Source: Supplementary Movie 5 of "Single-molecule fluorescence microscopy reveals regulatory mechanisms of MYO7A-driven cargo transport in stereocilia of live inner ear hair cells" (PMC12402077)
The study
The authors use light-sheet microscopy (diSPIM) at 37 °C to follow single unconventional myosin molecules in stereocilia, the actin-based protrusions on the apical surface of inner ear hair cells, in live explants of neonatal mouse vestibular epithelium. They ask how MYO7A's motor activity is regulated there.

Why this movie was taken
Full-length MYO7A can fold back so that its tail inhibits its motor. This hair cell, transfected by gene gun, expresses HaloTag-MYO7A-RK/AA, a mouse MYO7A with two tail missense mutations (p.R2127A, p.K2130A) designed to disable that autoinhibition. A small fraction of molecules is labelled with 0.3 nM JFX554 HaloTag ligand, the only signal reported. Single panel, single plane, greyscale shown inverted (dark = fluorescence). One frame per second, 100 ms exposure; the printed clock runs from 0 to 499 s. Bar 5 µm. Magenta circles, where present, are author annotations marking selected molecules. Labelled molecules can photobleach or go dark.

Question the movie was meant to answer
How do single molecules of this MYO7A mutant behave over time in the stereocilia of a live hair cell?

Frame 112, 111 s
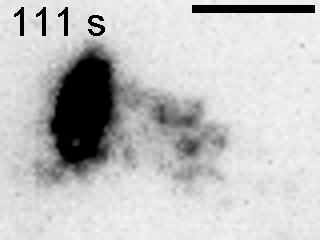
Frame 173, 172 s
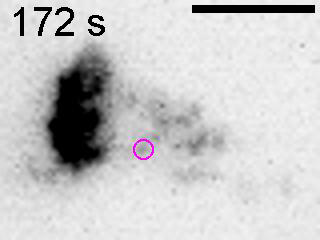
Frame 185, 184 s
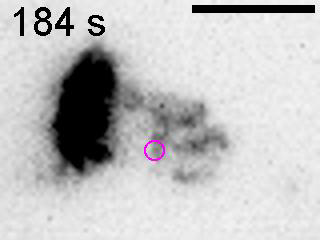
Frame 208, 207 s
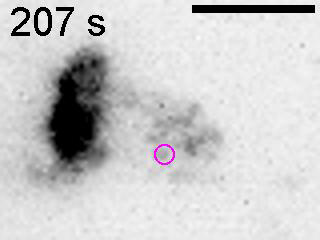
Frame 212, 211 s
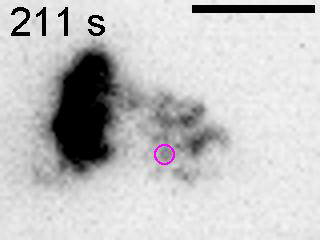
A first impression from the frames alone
A MYO7A-RK/AA molecule alternates two similar tipward bursts with long holds. Seen, with help from the authors' circle: an advance of about 0.8 µm (129 to 144 s), a hold of nearly 30 s, another advance of about 0.8 µm (172 to 188 s) and a final hold of about 27 s before disappearance, with the bundle moving far less. Burst pace is several times that reported for purified dimers [PMC10982375]. Inference: the molecule may switch between a walking and an anchored state, or between diffusion and rebinding, instead of walking steadily. Repeated autoinhibition is less likely in a mutant built to prevent it, so partner binding or actin obstacles deserve attention.

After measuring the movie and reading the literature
One uninhibited MYO7A molecule runs, waits, runs again
One molecule of a MYO7A motor mutant designed to be always on moved toward the tip of a hair-cell protrusion in two runs of about 0.7-0.8 micrometres, each followed by a wait of about 25 seconds; what causes the waits was not tested.

MYO7A is a myosin of inner-ear stereocilia. The RK/AA mutant is meant to remove its self-inhibition, and the authors call its movement processive, like that of forced dimers. The cause of any pausing cannot be tested here: there is no motor-dead RK/AA, no partner-binding mutant and no faster RK/AA movie.

The observation holds for 1 of the 3 circled RK/AA molecules, in one cell. After drift correction it moves 0.71 µm at 41 nm/s, holds for about 26 s at 2 nm/s, moves 0.76 µm at 45 nm/s and holds for about 24 s at 3 nm/s. Drift is about 0.05 µm. Constant velocity with the measured noise never matched it in 2000 simulations; strongly correlated wander gave p = 0.027, and rare 150-300 nm hops could imitate it. Signal leaves the first site as it reaches the second, which favours one molecule. However, near 168-172 s the spot shifts back slightly and brightens, with a neighbour close by, so a label swap is not excluded.

Repeats are thin. RK/AA molecule 3 runs then holds; molecule 2 gives no support for breaks. In Movie 3, 1 of 3 tail-less dimers gives 42, 2, 60 and 10 nm/s; the other two are steady or noisy. One tail-truncated molecule in Movie 6 runs then holds. The actin control has little net motion, but the same fit finds hops in it and its improvement is close to that of the tail-less dimer. These other tracks were hand-guided and not drift-corrected. The dimer is thus a hint, not a demonstration, that pausing needs no tail partner.

The reader's choice of walking versus anchored states, or diffusion and rebinding, stays open. Intermittent walking with bound pauses is the simplest account (about 45%, inference); switching tail anchors and irregular hops remain serious rivals. The speed is ordinary here: about four times the purified dimer value, but within the authors' 73 +/- 47 nm/s.

The paper plots this very trajectory in Fig. 3d with its plateaus but calls it processive and contrasts it with 'stepwise' anchored motors; I found no pause analysis. Runs broken by stalls are known for single myosin 10 in filopodia.

What remains is modest: the timing of pauses in one MYO7A trace, and a question about how sharp the paper's processive/stepwise distinction is. Pause statistics over its 42 dimer and 18 RK/AA tracks would answer it.

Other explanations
1. Tail anchoring to actin or membrane (harmonin, SANS) switching on and off. For: RK/AA keeps its tail, and the paper's anchored constructs give staircase traces. Against: possible pause in 1 of 3 tail-less dimers, weak. About 22%.
2. Irregular large hops or detach-diffuse-rebind without two states. For: simulated 150-300 nm hops reach the same gain (p = 0.13-0.23); 1 s frames cannot resolve diffusion. Against: both runs last about 17 s and look graded. About 18%.
3. Linked molecules or a label swap near 168-172 s. For: backward shift, brightness rise and a neighbouring spot at that time. Against: site-to-site hand-over and the authors' continuous kymogram. About 10%.
4. Repeated autoinhibition. Untested; disfavoured only by the mutant's design. About 3%.
5. Drift or bundle motion. About 0.05 µm, and the result survives correction. Under 2%.

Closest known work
PMC5077179 (opened at passages), nearest: single full-length myosin 10 in HeLa filopodia mixes directed tipward motion, stalls and back-and-forth motion; nearly all tracks show stalled or diffusive periods, and directed movement does not need the MyTH4-FERM domain. Same: run-stall-run on an actin bundle in a live cell. Differs: myosin 10, filopodia, about 1.4 µm/s.
PMC12402077 (source, opened): plots this molecule; describes stepwise movement only for MYO7A-HMM monomers or anchored MYO7A-HMM.
PMC7835385 (opened at passages): processive Drosophila myosin-7a/M7BP dimers, with M7BP tethering actin; no pause analysis in the passages seen.
PMC10982375 (opened at passages): review quoting 11.0 nm/s for dimerised human MYO7A. Our runs are about 4 times that, as the reader said; the source already discusses a 10-fold excess for in-cell dimers.
PMC5346999 (not opened, search abstract only): processive activated myosin-X.
Left as new: timing of the pauses in one MYO7A-RK/AA trace in a stereocilium.

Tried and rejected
Free 2-D Gaussian fitting was too noisy and disturbed by the circle and compression. The first script for other movies jumped to a neighbouring ridge on the known case and crashed. The guided version found the known breakpoints with more noise, and depends on nodes I read by eye. BIC was rejected as proof because it also favours breaks in the actin control. Hand-placed circle positions were not used as data. A preferred run length of 0.8 µm was rejected: n = 2, the first run starting in the glare of the cuticular plate. My earlier statement that the tail-less dimer shows no partner is needed was withdrawn as too strong.

